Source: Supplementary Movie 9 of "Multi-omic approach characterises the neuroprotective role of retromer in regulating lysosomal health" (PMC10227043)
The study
The authors delete VPS35, a core part of the Retromer protein-sorting complex, in human H4 neuroglioma cells. They compare these knockout cells with wild-type and rescued cells, using proteomics, RNA sequencing and microscopy of endosomes, lysosomes and autophagy.

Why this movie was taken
It belongs to a live-imaging set comparing autolysosome behaviour in wild-type and VPS35-knockout cells. This one shows a VPS35-knockout H4 cell co-transfected with LAMP1-GFP (lysosome membrane marker) and mCherry-LC3 (marker of autophagosomes and autolysosomes). Only the mCherry-LC3 channel is shown, in red, in a single panel; the GFP and merged versions are separate movies. Spinning disk confocal, 37 °C, captured at about 2 frames per second. The printed clock (h:mm:ss) runs from 0:00:00 to 0:04:57. Scale bar 5 µm; printed magnification 192x. Cells were imaged in either amino-acid-free, serum-free medium or full medium; which was used here is not stated.

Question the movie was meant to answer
How do the mCherry-LC3-marked compartments of a VPS35-knockout cell behave over about 5 min, in shape, position and number?

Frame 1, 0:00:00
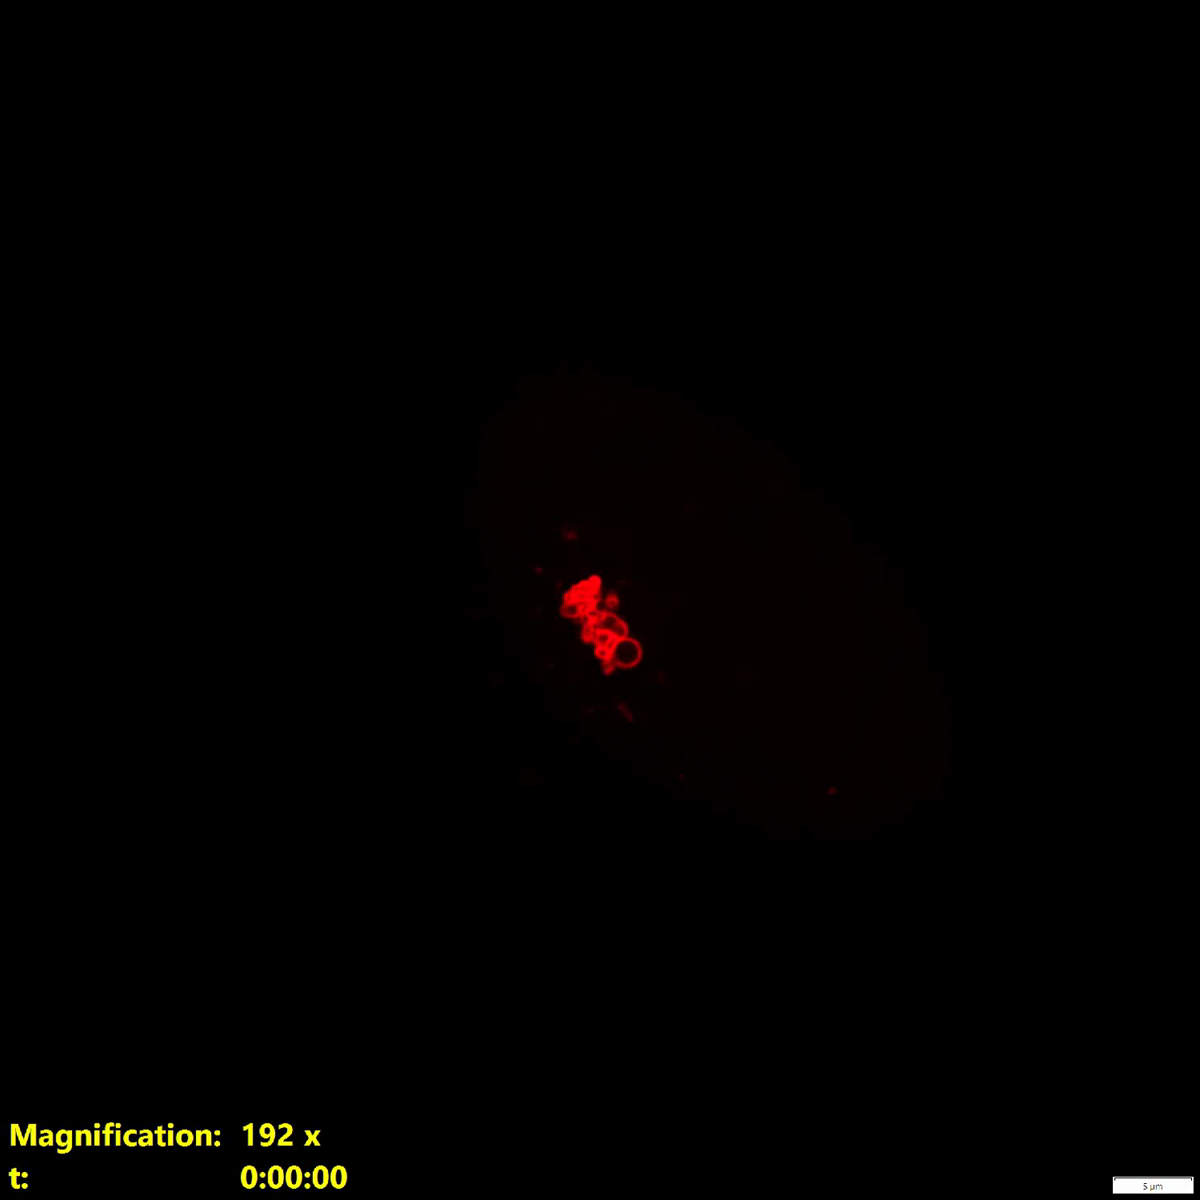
Autophagy, the cell's route for delivering cytoplasm to lysosomes, is being followed here through LC3. LC3 is normally lipidated onto growing autophagosome membranes, which enclose cargo and fuse with lysosomes to form autolysosomes. ATG4 then strips LC3 from the outer membrane, while hydrolases digest the inner membrane and cargo. mCherry tolerates acid, so it stays visible after fusion. Retromer, built around VPS35, recycles receptors and other membrane proteins out of endosomes; its loss is known to disturb lysosomal composition and function. The movie asks whether LC3 compartments in this knockout cell still move, fuse, tubulate and turn over.

At the start, the cell holds most of its membrane-bound LC3 in one crowded cluster about 6 µm long, with only a few faint puncta elsewhere. A weak diffuse pool fills a smooth oval that is almost certainly the nucleus, not the whole cell: LAMP1-positive lysosomes in the companion channel lie well beyond it, and soluble LC3 is nucleus-enriched in other cells (PMC2843706). Several compartments are swollen, the largest nearly 2 µm across, with LC3 on the rim and a dark lumen. The largest also carries LAMP1 in that channel, so it fits an enlarged autolysosome that has kept LC3 on its limiting membrane, though LC3 conjugated directly to a swollen endolysosome would look the same. Clustering beside the nucleus may reflect dynein-driven gathering near the centrosome, but neither is labelled. One frame cannot show whether turnover is blocked.

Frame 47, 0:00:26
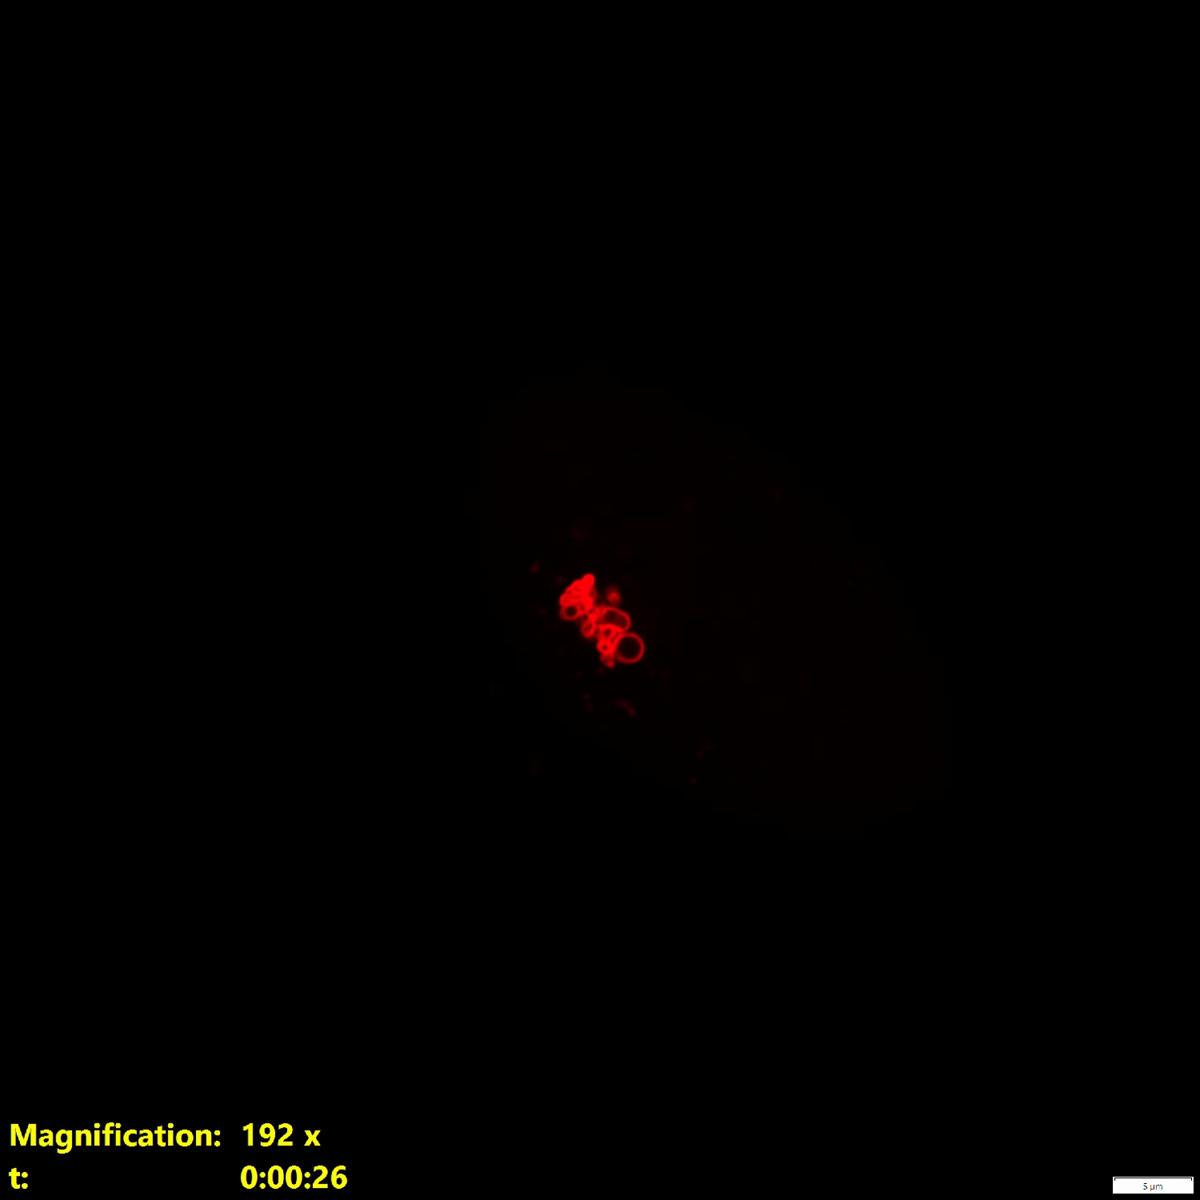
The LC3-positive cluster holds together over these 26 s while its members shift and deform against one another. That suggests compartments that are tethered or crowded together but still have flexible membranes. The largest vacuole moves only about 0.3 µm and keeps its round shape and diameter of just under 2 µm, so it shows no net swelling or shrinkage. Its broad neighbour flattens into an oval, probably under pressure or pull from adjacent organelles, while the dense upper group edges away from the lower one and a small ringed compartment in it comes more clearly into view, perhaps by tilting into the focal plane. I see no clear fusion, budding or tubule.

Transport elsewhere is not stalled: one faint punctum near the far end of the nucleus appears to travel about 1.3 µm in 4 s and then disappears. That speed fits motor-driven movement on microtubules, and it probably left the optical section. The clustered vacuoles may be slow because of their size, tethering or drag.

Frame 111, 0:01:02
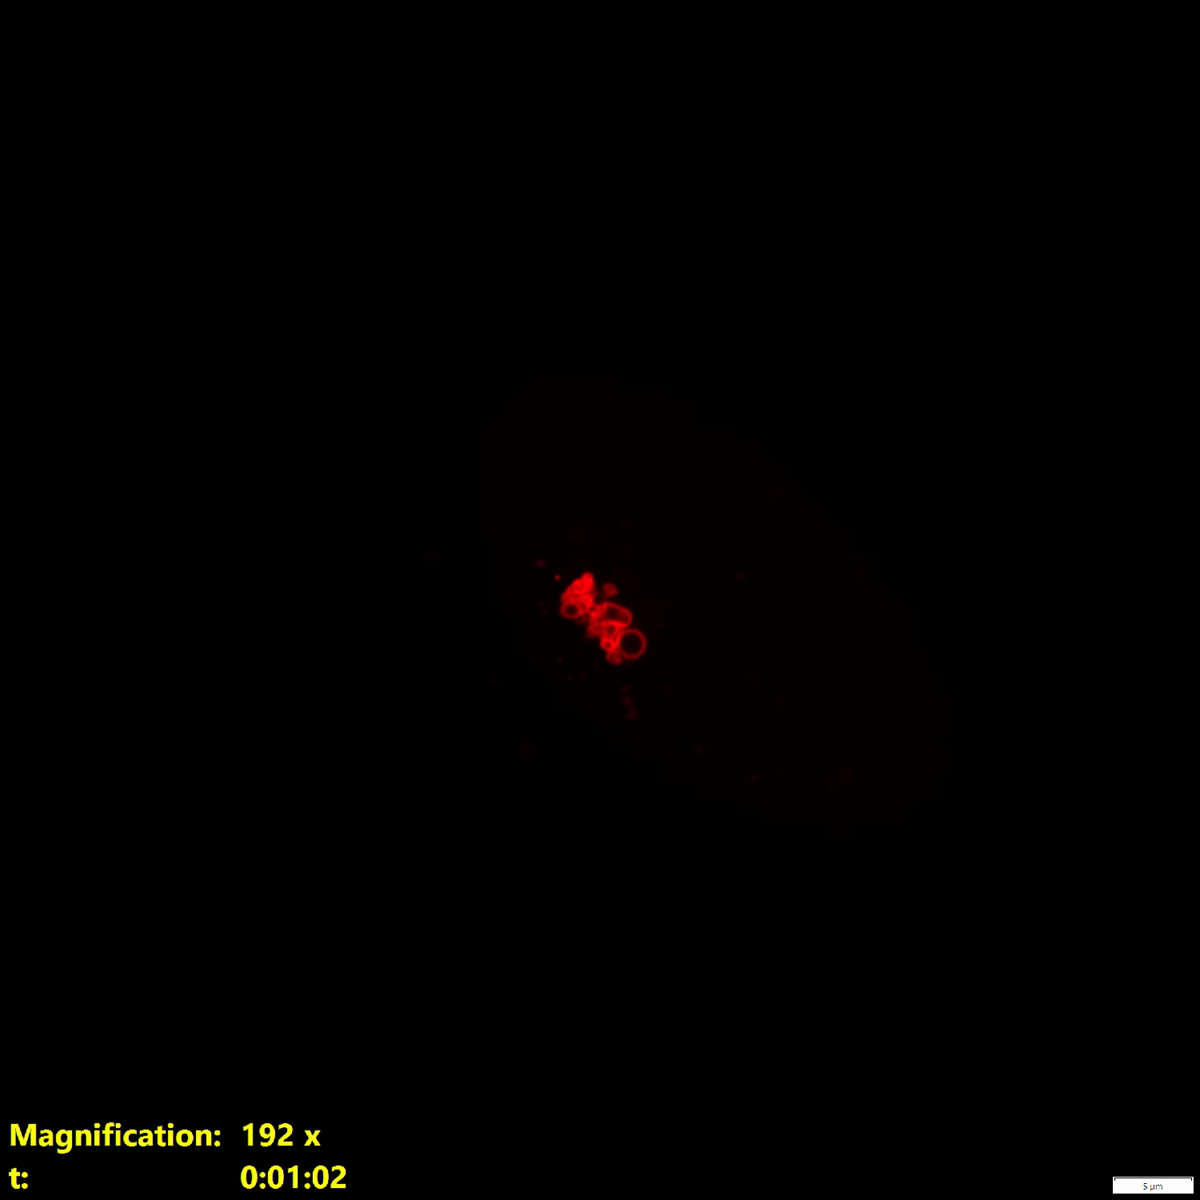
The knockout cell keeps its LC3-positive vacuoles as one persistent assembly while small carriers run fast beside it. Two puncta in succession, at about 0:00:44 and 0:00:56, appear beside the nucleus and follow nearly the same curved path toward the cluster. The first covers about 3.9 µm in 3 s; the second covers about 3.7 µm in under 6 s, with a pause. Both are lost before reaching it. The shared path and stop-and-go speed fit motor transport on one microtubule, probably by dynein if the cluster lies near the centrosome.

In the cluster there is local rearrangement but no resolved fusion, fission or loss of a large member over these 36 s. The largest vacuole drifts only about 0.3 µm at nearly constant diameter, so its membrane area and volume appear roughly balanced. The drawing apart of the upper and lower groups does not continue, so it was probably jostling within a tethered or crowded cluster. A small ringed compartment sharpens at the lower end while another near the middle blurs, most simply by tilting through the optical section.

One punctum beside the upper group brightens, by LC3 recruitment or by entering focus. Below the cluster, a faint bent structure lengthens into a row of about three spots. This could be a tubule breaking up, as in lysosome reformation, but separate vesicles lining up on a microtubule would look the same.

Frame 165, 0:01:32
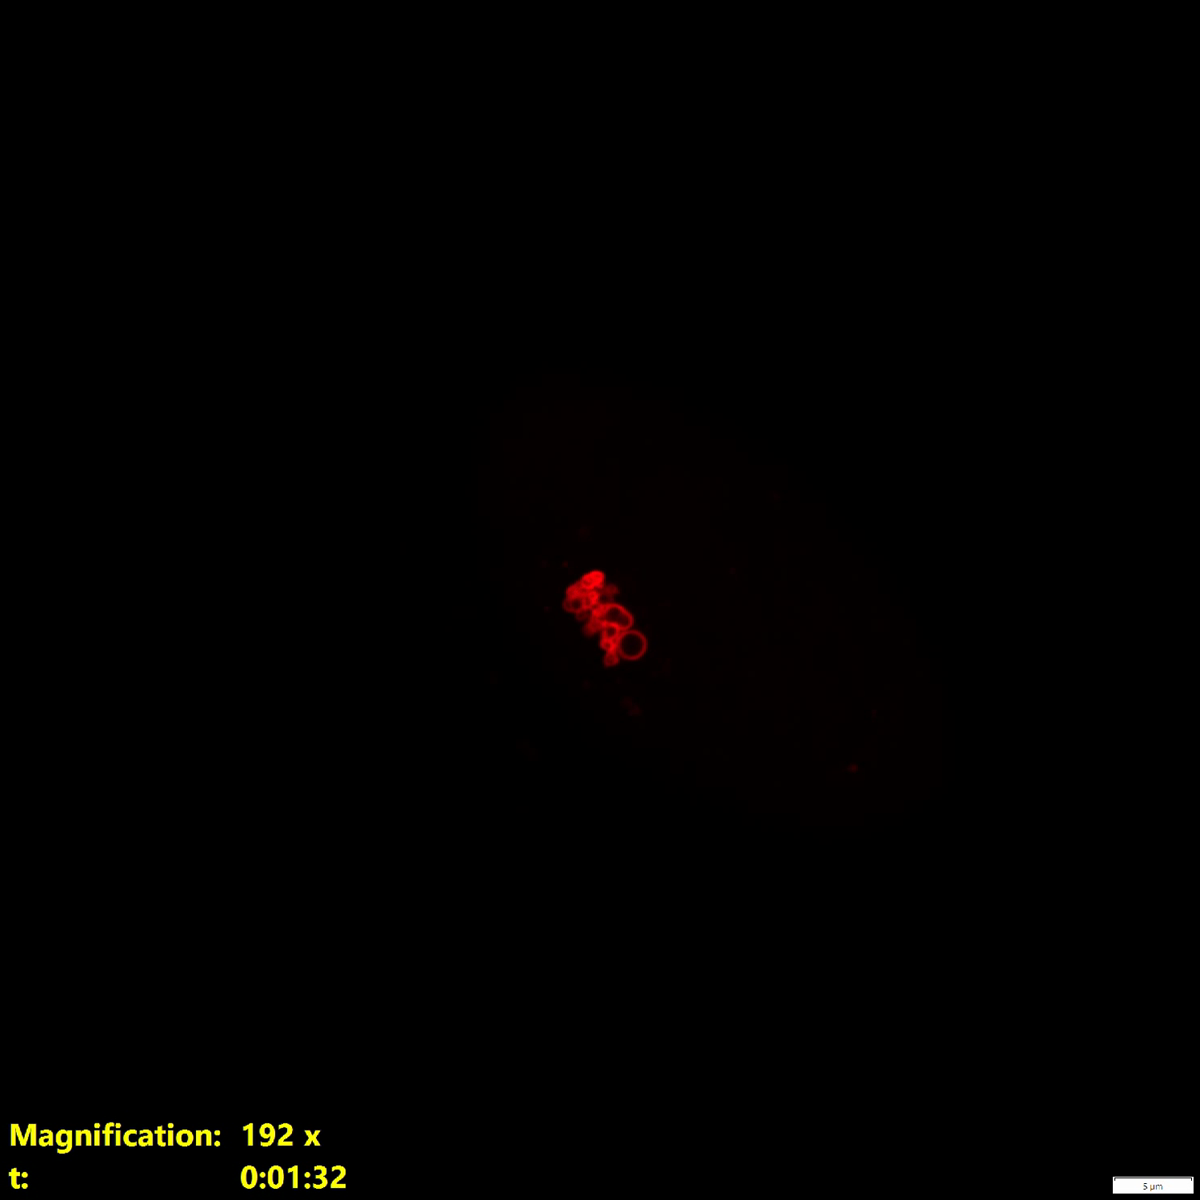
The upper group of LC3-positive compartments in the knockout cell rearranges, mostly in the second half of these 30 s. What looked like a dense wedge opens into several small rings, topped by a bright oval with a visible lumen. Rotation or sliding of tethered vesicles through the optical section explains this most simply, since nothing resolvably buds off or fuses. The motion is local: the largest vacuole stays in place at constant diameter, while its neighbour becomes more angular, consistent with a pliable membrane shaped by its contacts.

Below the cluster, the row of three spots shrinks to a nearly stationary pair that then dims. This gives no further support to a tubule breaking up, and loss of focus could account for the missing spot. Beside the upper group, a small punctum shifts about half a micrometre away from the cluster within 5 s, then can no longer be distinguished. Near the far end of the nucleus, another gradually becomes compact and brighter, through LC3 recruitment, vesicle convergence or entry into focus.

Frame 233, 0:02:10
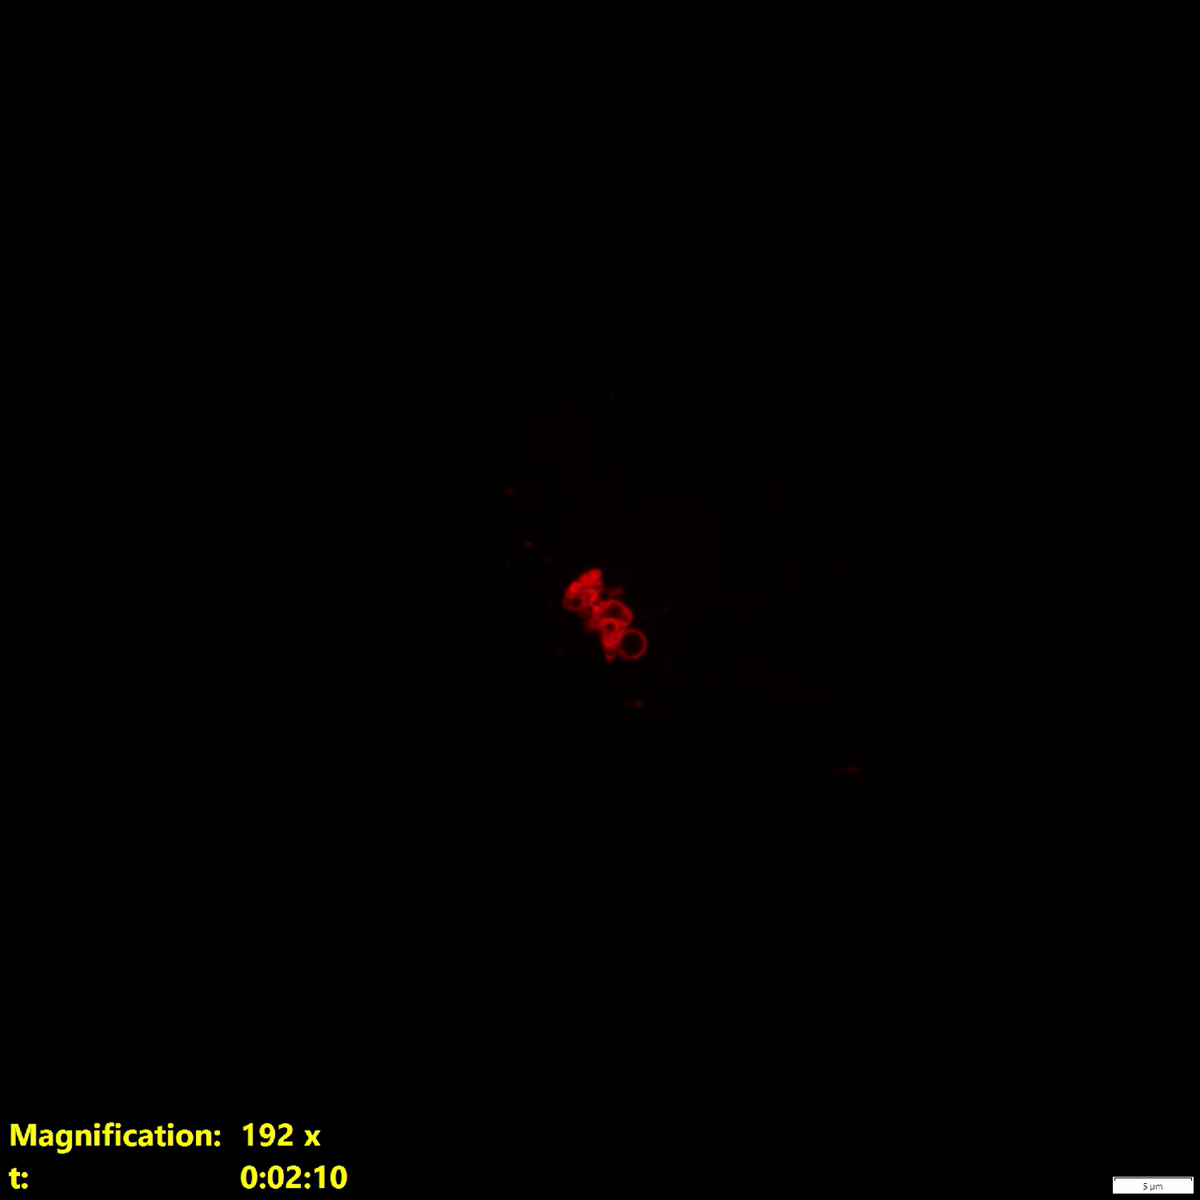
The knockout cell's LC3-positive cluster keeps remodelling at its two ends while its large vacuoles persist. Late in these 38 s the bright oval capping the upper group loses its visible lumen and the group tapers back into a wedge. This reversal favours tethered vesicles tilting through the optical section over lasting fusion or fission. At the lower end, the small rings become harder to separate and the terminal compartment narrows; compression or rotation could do this, and I cannot exclude fusion. The middle vacuole becomes more dome-shaped against its neighbours, while the largest stays round at constant diameter.

The punctum near the far end of the nucleus stays almost in place but, from about 0:01:51, carries a clear faint tail pointing back toward the cluster side, making it over 1 µm long. It may be a short tubule or a second vesicle alongside. Two puncta also become visible between the cluster and the nearer nuclear rim by the end, probably by moving into focus, so small carriers still seem mobile.

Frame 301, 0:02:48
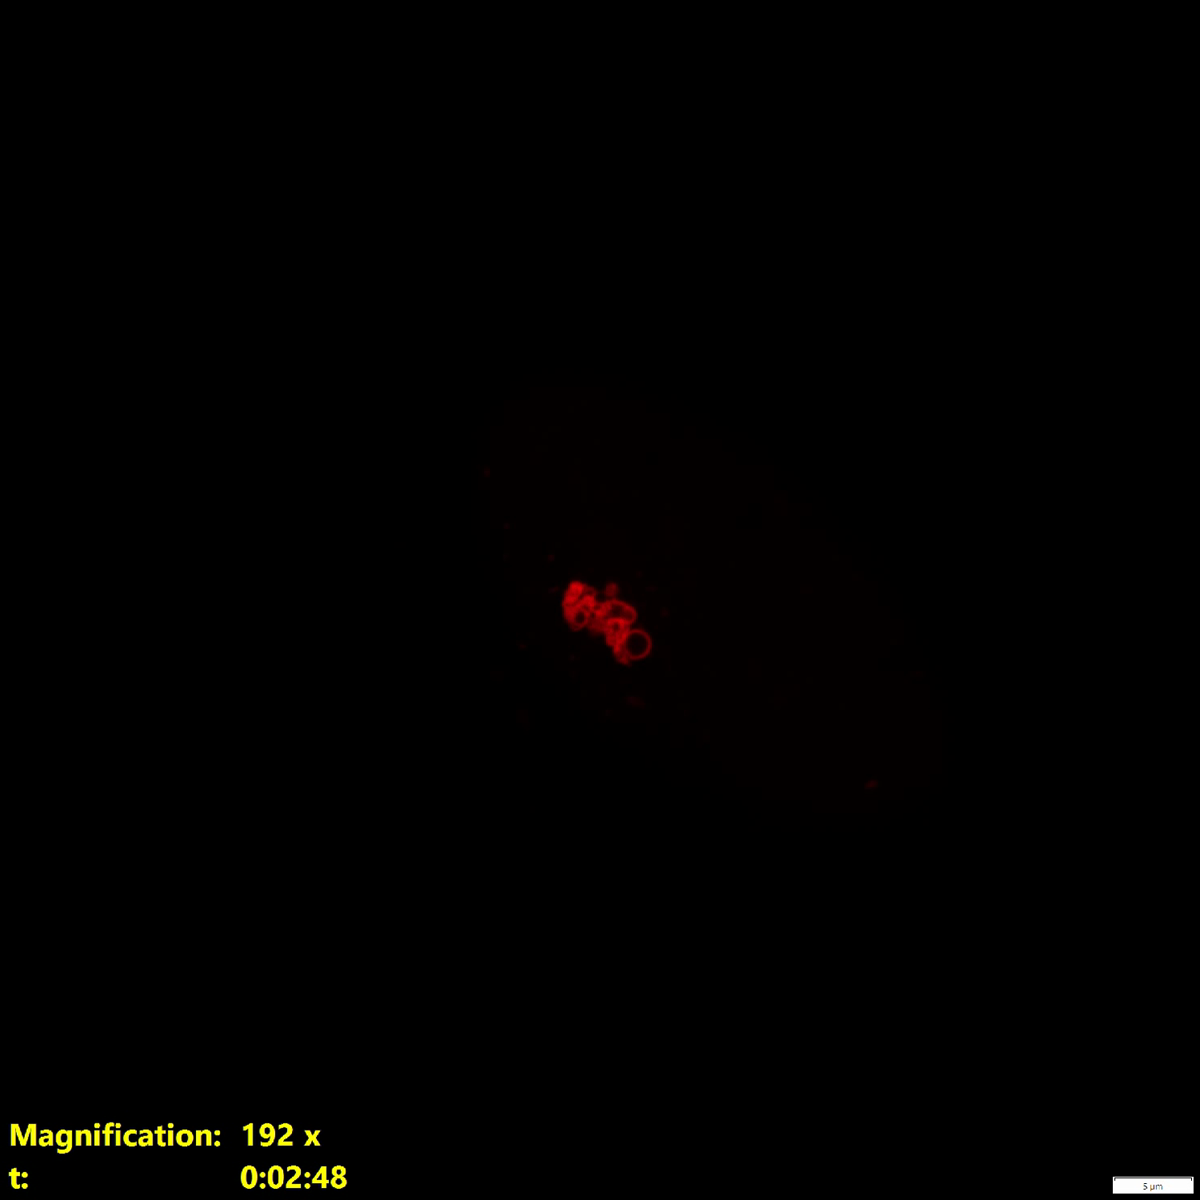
The knockout cell's LC3-positive cluster swings around its middle, a more coordinated motion than the earlier jostling. From about 0:02:16 the tip of the upper group moves steadily by roughly 1.3 µm, while the lower end slides about 1 µm the other way and tucks against the largest vacuole; the line joining tip and largest vacuole turns by about 13°. Opposite shifts at similar times suggest mechanically linked compartments turned by motor or cytoskeletal forces, though changing focus at the tips could exaggerate this. The turn exposes distinct rings in the upper group, so the wedge still contained separate compartments, weakening the case for fusion there. The largest vacuole drifts only 0.3 µm at constant diameter. The punctum beside the upper group becomes rounder and clearer without visibly joining the cluster.

Near the far end of the nucleus, the tailed punctum shortens, stretches once more at 0:02:17 and is gone a second later. The elongated form thus lasted about half a minute, and it probably left focus without resolving into tubule or vesicle pair. Another punctum appears about 2.7 µm away near 0:02:37, then shifts inward by roughly 1.2 µm by the end; it may be the same carrier returning to focus.

